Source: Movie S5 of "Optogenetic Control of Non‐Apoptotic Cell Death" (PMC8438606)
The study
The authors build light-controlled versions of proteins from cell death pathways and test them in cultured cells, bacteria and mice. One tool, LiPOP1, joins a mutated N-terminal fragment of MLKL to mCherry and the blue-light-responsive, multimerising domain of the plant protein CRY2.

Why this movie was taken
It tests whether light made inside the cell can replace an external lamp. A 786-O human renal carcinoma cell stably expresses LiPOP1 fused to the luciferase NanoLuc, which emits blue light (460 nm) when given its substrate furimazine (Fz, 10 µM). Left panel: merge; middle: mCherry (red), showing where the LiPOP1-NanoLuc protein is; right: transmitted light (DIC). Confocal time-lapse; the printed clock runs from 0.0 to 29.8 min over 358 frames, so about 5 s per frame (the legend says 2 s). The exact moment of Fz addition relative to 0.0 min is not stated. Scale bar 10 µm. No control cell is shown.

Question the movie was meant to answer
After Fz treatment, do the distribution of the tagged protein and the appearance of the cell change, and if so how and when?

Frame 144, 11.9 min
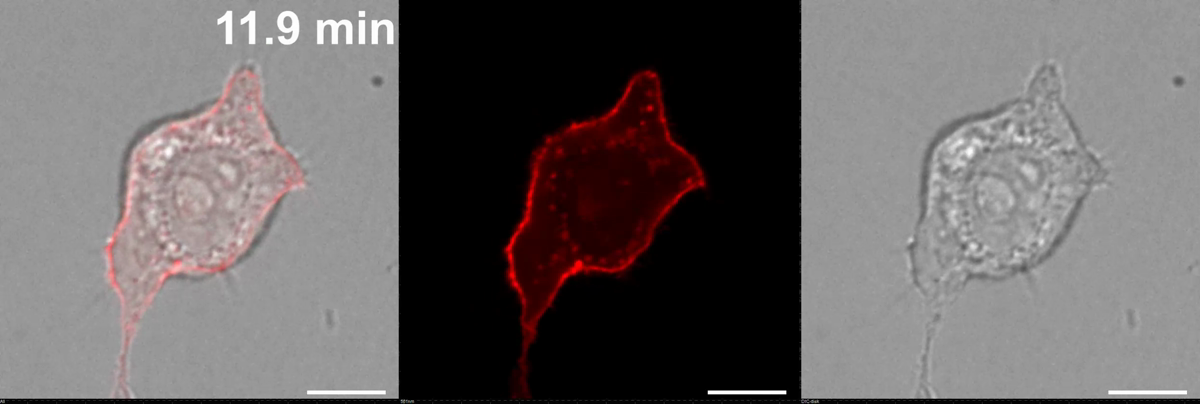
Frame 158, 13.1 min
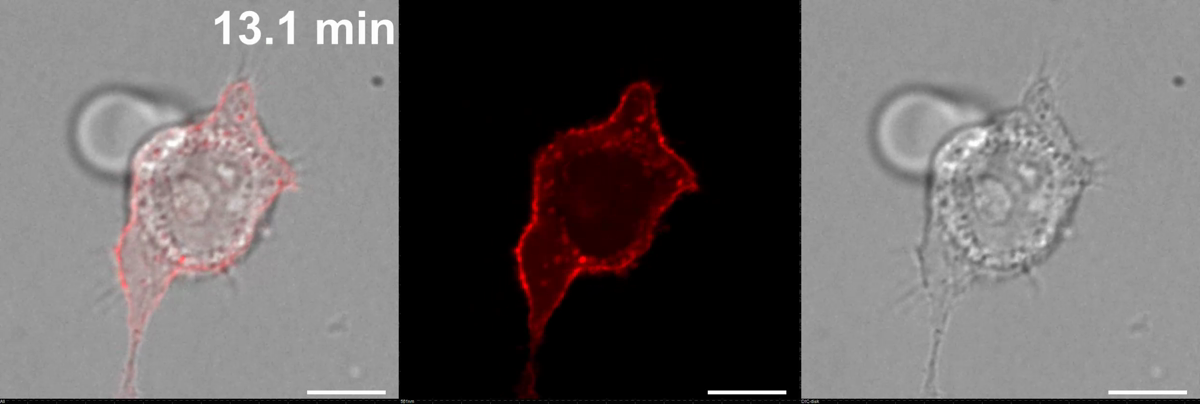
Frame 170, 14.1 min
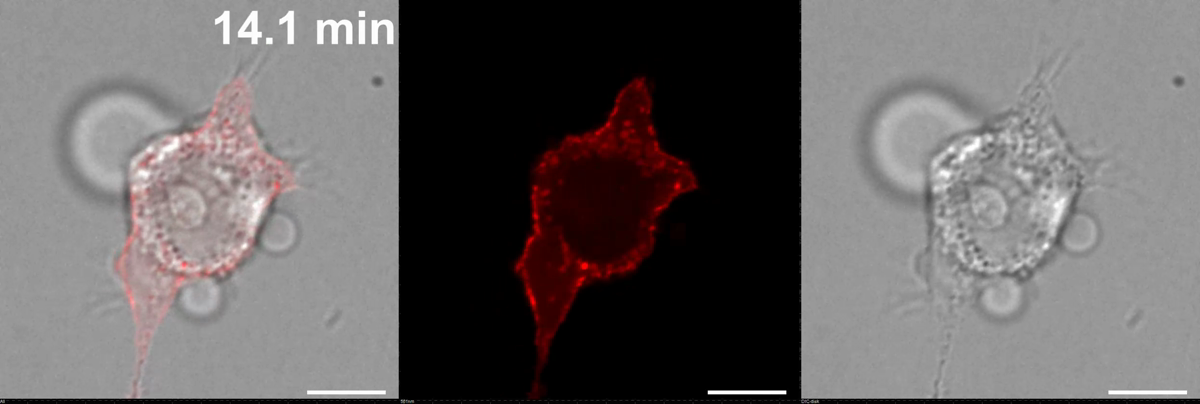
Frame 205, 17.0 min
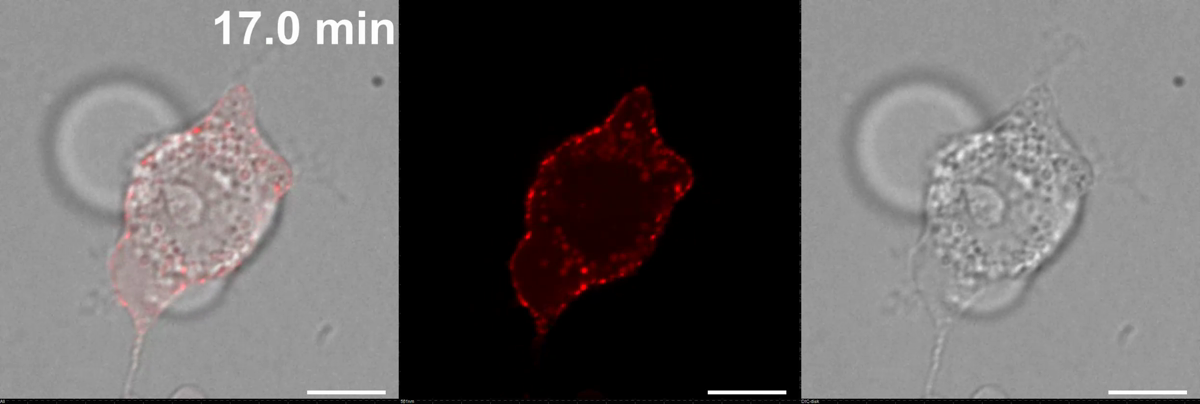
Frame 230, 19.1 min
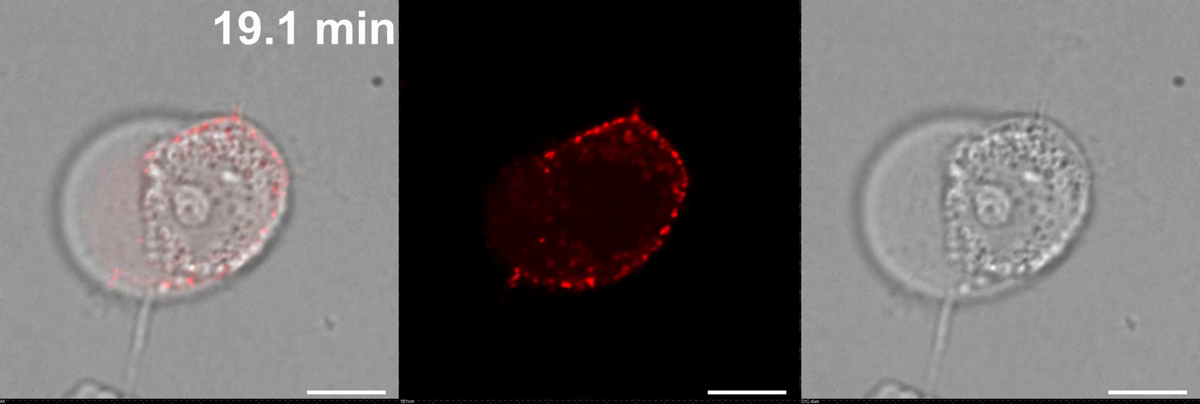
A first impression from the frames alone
Diffuse LiPOP1 signal in the cytoplasm rises again just as the rim weakens and beads, about a minute after the first bleb. Seen: the lower-lobe cytosol is dim at 11.9 min, brighter at 13.1 min and clearly brighter at 13.6-14.4 min. It then falls again by 15.3-17.0 min. Over the same minutes the continuous rim dims and breaks into beads, and the nuclear area darkens. Bleaching cannot raise a signal. My notes recorded only that diffuse signal persisted, not that it recovered. Inference: part of the membrane-bound protein may be released when the membrane fails. Calcium entry could, for example, activate phospholipase C and remove PIP2, so weakly bound protein leaves while the strongest clusters remain as beads. Alternatives are a thinner lobe showing its upper and lower membranes face-on, a focus change as the cell rounds, or organelles leaving the lobe. The simultaneous darkening of the nucleus makes a plane change a serious rival.

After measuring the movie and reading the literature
Brief cytoplasmic brightening as a dying cell blebs
In one dying cell (1 of 3 filmed cells measured), the cytoplasm brightened by 20-33% for about two minutes just after its first bubble appeared, but whether the death protein left the membrane or the cell merely changed shape was not tested and cannot be told from this movie.

What cannot be tested comes first: one colour, one optical plane, one cell, no volume marker, calcium or lipid sensor. The movie can show a brightening, not its cause. The brightening occurs in 1 of 3 LiPOP1 cells measured; the other two, both HeLa cells under external light, do not show it.

In this 786-O cell LiPOP1 moves from cytoplasm to plasma membrane within the first minute, and cytoplasmic mCherry then drifts down. The first reader saw it rise again as blebbing starts, and that is correct. Between frames 148-153 and 161-166 the lower lobe brightens by 33%, the upper process by 20% and the perinuclear cytoplasm by 29%, well outside noise, and all return within about two minutes. They rise together, 30-50 s after the first visible bleb. Nothing similar occurs earlier in the lobe or upper process. Frames, background and a fixed debris spot show no technical jump.

The stated link to a weakening, beading rim holds only partly. The lobe's own rim does not weaken while the lobe fills. Around the whole outline the rim peak falls 20%, but its outer edge broadens as much, so a tilted or blurred wall would suffice. Clear rim loss and most beading come later, when the cytoplasm is already dimming. The lobe's interior gain does resemble its rim-band loss, which keeps release alive.

Cell and lobe contract in the same minutes, which alters thickness and wall slope in a single section. I rate this most likely, but it fits imperfectly: the lobe shrinks about 50 s before brightening, the upper process keeps shrinking as it dims, thick and thin regions behave alike, and the edge stays broad while brightness falls. Water loss should brighten the nucleus, which dims. Nucleolar loss coincides but looks too small a source.

Movies 3 and 4 are weak negatives, since cell type, activation and severity differ; still, they count against a general release driven by blebbing or calcium.

The paper does not report the event: Fig 3b skips from 2 to 15 min, Fig 3c stops at 300 s, and Fig S3g is too sparse. The nearest known result is the brief cytosolic rise of HMGB1 in necroptosis; release of charged membrane proteins by PLC or calcium is also known. What is left as new is one brief cytoplasmic rise of a tagged MLKL fragment in one cell. Judgement: contraction/geometry about 45%, membrane release about 25%. A membrane dye or volume marker with z-stacks would decide.

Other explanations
(A) Partial release of LiPOP1 from the membrane, e.g. by calcium entry and phosphoinositide loss: about 25%. Tests available here came out against or neutral: no rise with calcium in Movie 4, none during blebbing in Movie 3, lobe rim peak does not fall while the lobe fills, and the whole-outline peak loss is matched by broadening. FOR: synchrony in three regions, smooth texture, timing; in the lobe, total nearly flat (236k to 230k) while interior gains 16k and rim band loses 22k; the construct binds phosphoinositides on lipid strips (source Fig 1o). Calcium, PLC and PIP2 in this cell: untested.
(B) Water loss to blebs or organelles concentrates the protein: about 12%. FOR: large blebs, shrinking body. AGAINST: the nucleus should concentrate too but dims. Cell volume untested.
(C) Release of nuclear or nucleolar protein: about 8%. FOR: nucleolar signal falls 45.6 to 34.7 in the same minute, and a short-lived cytosolic rise of nuclear HMGB1 is known. AGAINST: rough in-plane nuclear loss by the peak is about 2 levels over about 10k px, some quarter of the cytosolic gain (12 levels over about 6k px; estimate).
(D) Stage drift, laser or display change: under 5%. AGAINST: debris spot and background constant; nucleus and cytoplasm move oppositely. A shift of the cell itself relative to the plane is part of the geometry explanation.
(E) Organelles leaving the lobe: under 5%; DIC texture in the lobe does fall (2.64 to 1.90), but organelle-rich perinuclear cytoplasm rises equally.

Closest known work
Nearest: PMC6203740 (opened in passages): during necroptosis HMGB1 leaves the nucleus and cytosolic HMGB1 rises steeply but briefly before release. Same: short cytosolic rise at membrane failure. Differs: another protein, from the nucleus, then lost from the cell.
Nearest by tool: PMC9709077 (opened): light-driven MLKL-CRY2olig; PM recruitment, sustained calcium rise in dying cells, later rupture. No cytosolic return of MLKL in passages read.
PMC12034931 (opened in passages): polybasic Cav beta2e leaves the PM after PLC activation or ionomycin; same proposed mechanism, but shown at 60 min and it also fills the nucleus, which here dims.
PMC9242647 (opened in passages): ATP loss depletes PM PIP2/PI4P and releases polybasic proteins over tens of minutes.
PMC11967802, PMC7305196 (opened in passages): MLKL shedding and hotspots; no rebound in passages read.
PMC9576727 (title only): PI(4,5)P2 enhances MLKL channel activity.
Left as new: only the description of one brief rise of tagged MLKL fragment in the cytoplasm at blebbing, in one cell; no mechanism.

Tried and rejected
Plane drift of the stage (debris and DIC steady); duplicated or spliced frames (none); face-on beaded membrane (interior smoother at the peak); simple local concentration by lobe shrinkage (starts too early); rim-to-cytoplasm budget (suggestive in the lobe; not supported by the contour profile). The contour profile uses 3-frame averages and its rim-excess values are confounded by the rising interior baseline, so only peak and outer width were used. Repeat in Movies 3 and 4 (absent). Bleb lumen as a readout of soluble protein: right bleb enters the focal plane only after frame 168, so uninformative for onset. First Movie 3 script failed on an empty mask and was rerun; the first plotting script failed after printing its table, and the plot was redone.

